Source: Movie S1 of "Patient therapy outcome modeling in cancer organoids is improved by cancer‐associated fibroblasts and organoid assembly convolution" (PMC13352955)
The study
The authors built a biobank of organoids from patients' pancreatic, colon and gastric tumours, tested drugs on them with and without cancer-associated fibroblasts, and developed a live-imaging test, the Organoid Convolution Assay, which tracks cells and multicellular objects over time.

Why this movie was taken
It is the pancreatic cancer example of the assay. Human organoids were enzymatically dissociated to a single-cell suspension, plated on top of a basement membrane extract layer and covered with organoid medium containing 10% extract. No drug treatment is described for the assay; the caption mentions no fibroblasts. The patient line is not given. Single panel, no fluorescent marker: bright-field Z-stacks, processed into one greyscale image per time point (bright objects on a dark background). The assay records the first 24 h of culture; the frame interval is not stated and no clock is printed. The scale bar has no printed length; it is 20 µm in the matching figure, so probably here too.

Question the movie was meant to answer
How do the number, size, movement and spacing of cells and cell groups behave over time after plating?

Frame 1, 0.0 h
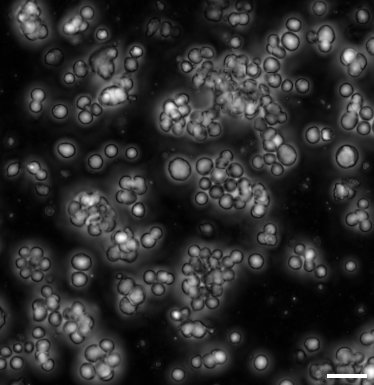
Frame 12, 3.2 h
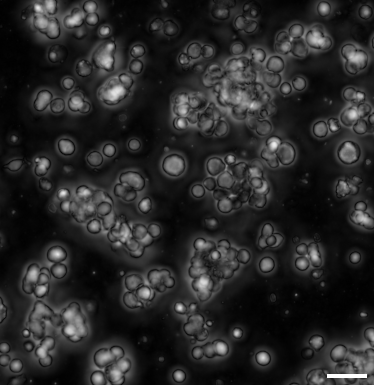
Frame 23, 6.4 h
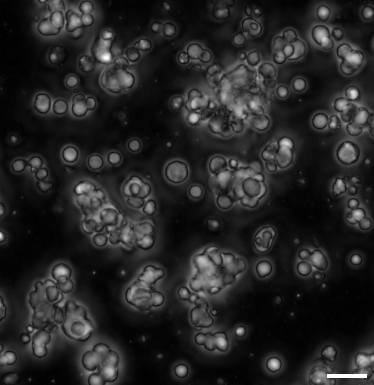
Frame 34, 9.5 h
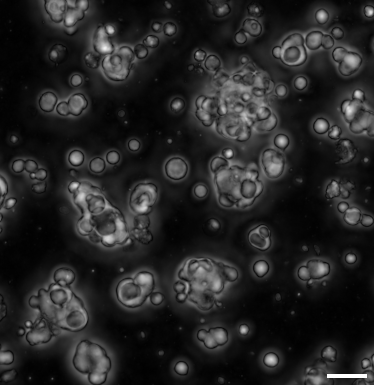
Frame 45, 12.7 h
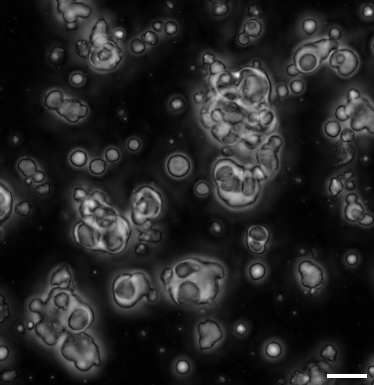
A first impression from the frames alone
A flat slit at a cell-cell interface inflates through a lens into a sphere. Frames: at 4.6-6.7 h the group shows a long, straight, paired boundary between two apposed cells. At 7.5-8.7 h this becomes a lens, and by 9.5-10.7 h a round space surrounded by an even wall. Inference: this sequence is better evidence of an intercellular lumen opening at a shared contact than of an intracellular vacuole, which would be expected to start round. It also puts the start of opening within about 5-7 h of the start of imaging, early enough to suggest that some cells kept apical components through dissociation. This is the movie's clearest evidence on the lumen-versus-vacuole question left open in the notes.

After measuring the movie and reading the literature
A flat cell contact becomes a round cavity
In one of nine small groups of re-assembling cancer cells followed closely, a thin line at a newly tightened cell contact is followed by a lens-shaped space that rounds up over a few hours, most likely an ordinary cavity between cells, although the film cannot prove it.

What cannot be tested comes first. No membrane, apical or nuclear label and no raw Z-stack is available, so this film cannot show whether the space lies between cells or within one, or whether apical material survived dissociation. Among nine groups followed closely (six pancreatic, three gastric), the thin-line-to-lens sequence was seen in one. The colon movie is hidden by overlays.

In that one group, separate round cells close a gap over frames 14-17. A dark line with bright flanks marks the tight contact in frames 17-19, at the limit of the image. From frame 20 there is a lens in the same place, with dark edges 7-8 px apart. This is earlier than the first reader said. The step itself is not tracked: contrast reverses, the group turns and rearranges, and tracing at frames 17-20 depends on where it is seeded, so I give no growth rate for it.

From frame 21 the shape is measured more securely, apart from frames 25-30. The minor/major ratio goes from 0.56-0.60 to 0.87 by frame 36, while the long axis stays about 20-22 px and the group's outer radius does not grow. This is rounding more than inflation, and tilt may contribute.

A lumen opening at a cell contact is the best reading, at about 60%. The site, the flat start and a core darker than a compact single cell support it; the core is not much darker than a less compact attached cell, which is against. The first reader's contrast between a flat lumen and a round vacuole is not decisive. Other spaces in this movie were rounded or elongated when first traced, at least one rounded space first appears at a junction, and apical vacuoles can fuse with a contact to begin a lumen.

The idea of retained apical components is not supported. The lens appears about six frames after the gap began to close: 1.7 h on the supplied clock, 2.0 h at the paper's 20 min per frame. Dissociated mouse pancreatic cells typically nucleate a lumen about 2 h after meeting. Nor is this the movie's first space.

The source paper measures the size, speed, number and spacing of objects. Its Fig. 4B shows apparently this field at 0 and 24 h only, without comment on internal spaces. Its supplementary PDF was unavailable. The nearest known work, PMC12238380, already establishes lumens nucleating at contacts; what is left is one unlabelled example in human tumour cells.

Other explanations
(a) The slit is an ordinary contact edge and the lens is a separate feature (overlapping cell or another lumen) turning into view at frame 20: about 22%. For: contrast reversal, attached cell's bearing moving from 36-39 to 14 deg over frames 18-24, unstable tracing across the step. Against: same place and orientation.
(b) A flat lumen tilting from edge-on to face-on, giving false rounding: may contribute to any lumen reading. For: long axis constant while only the short axis grows. Against: bearing stays 14-22 deg in frames 24-38 and the lower bright wall stays in place; tilt about the long axis is not excluded.
(c) Intracellular vacuole, or apical vacuole that then fuses with the contact: about 12%. For: one gastric space seems to start round inside a small cell. Against: flat start at a contact. A round start would not by itself prove a vacuole.
(d) Engulfed cell: about 6%. For: smooth sphere within a crescent wall; core brightness near that of the attached cell. Against: flat start; core darker than a compact single cell.

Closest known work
PMC12238380 (opened), nearest: dissociated MDCK and mouse E13.5 pancreatic cells nucleate a lumen at the contact after division or after two cells meet, typically in about 2 h. Same: contact site, delay. Differs: fetal mouse or MDCK, labelled. Left as new: one unlabelled example in human pancreatic tumour organoid cells.
PMC11269295 (opened): mouse PDAC organoids open clear lumens by fluid intake, swelling and fusion, fluid separating adjacent cells. Differs: growing branched organoids over days, not reassembly.
PMC13547361 (opened): MDCK apical vacuoles fuse with the contact to start a lumen; apical protein is internalised into vacuoles on calcium withdrawal. Shows vacuole and lumen are not exclusive. Differs: MDCK.
PMC7903752 (opened): mouse pancreas and human cholangiocarcinoma clusters contract, polarise and form a lumen (example about 13.5 h). Differs: seeded clusters.
PMC9753465 (not opened; abstract): cadherin adhesion localises the apical initiation site without division in mouse stem cells.

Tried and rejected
Five-fold area jump at frames 19-20: withdrawn, seed-dependent.
My first statement that the other spaces all start round: narrowed. Of three others measured, one was rounded when first traced (right group, ratio 0.74-0.88), one was elongated (upper foursome, 0.46-0.54 at frames 19-21) and one went from 0.55 at frame 23 to 0.90 at frame 27 (upper right), after an unstable frame 22. These control contours were not checked by overlay. So a lens-to-round change may recur (1 of 3), but a thin line before it was seen only in the target.
Round start as proof of a vacuole: rejected, since at least one rounded space first appears at a junction between cells.
Flat line at frame 32 in the right group: looks like a septum between two spaces, not an opening slit.
In-plane rotation as cause of rounding: not supported after frame 24.
Whole-group inflation: no outer growth, frames 20-38.
Not done: a census of straight contacts that never open, so the slit's predictive value is unknown. Some close-ups missed their target and were not used.

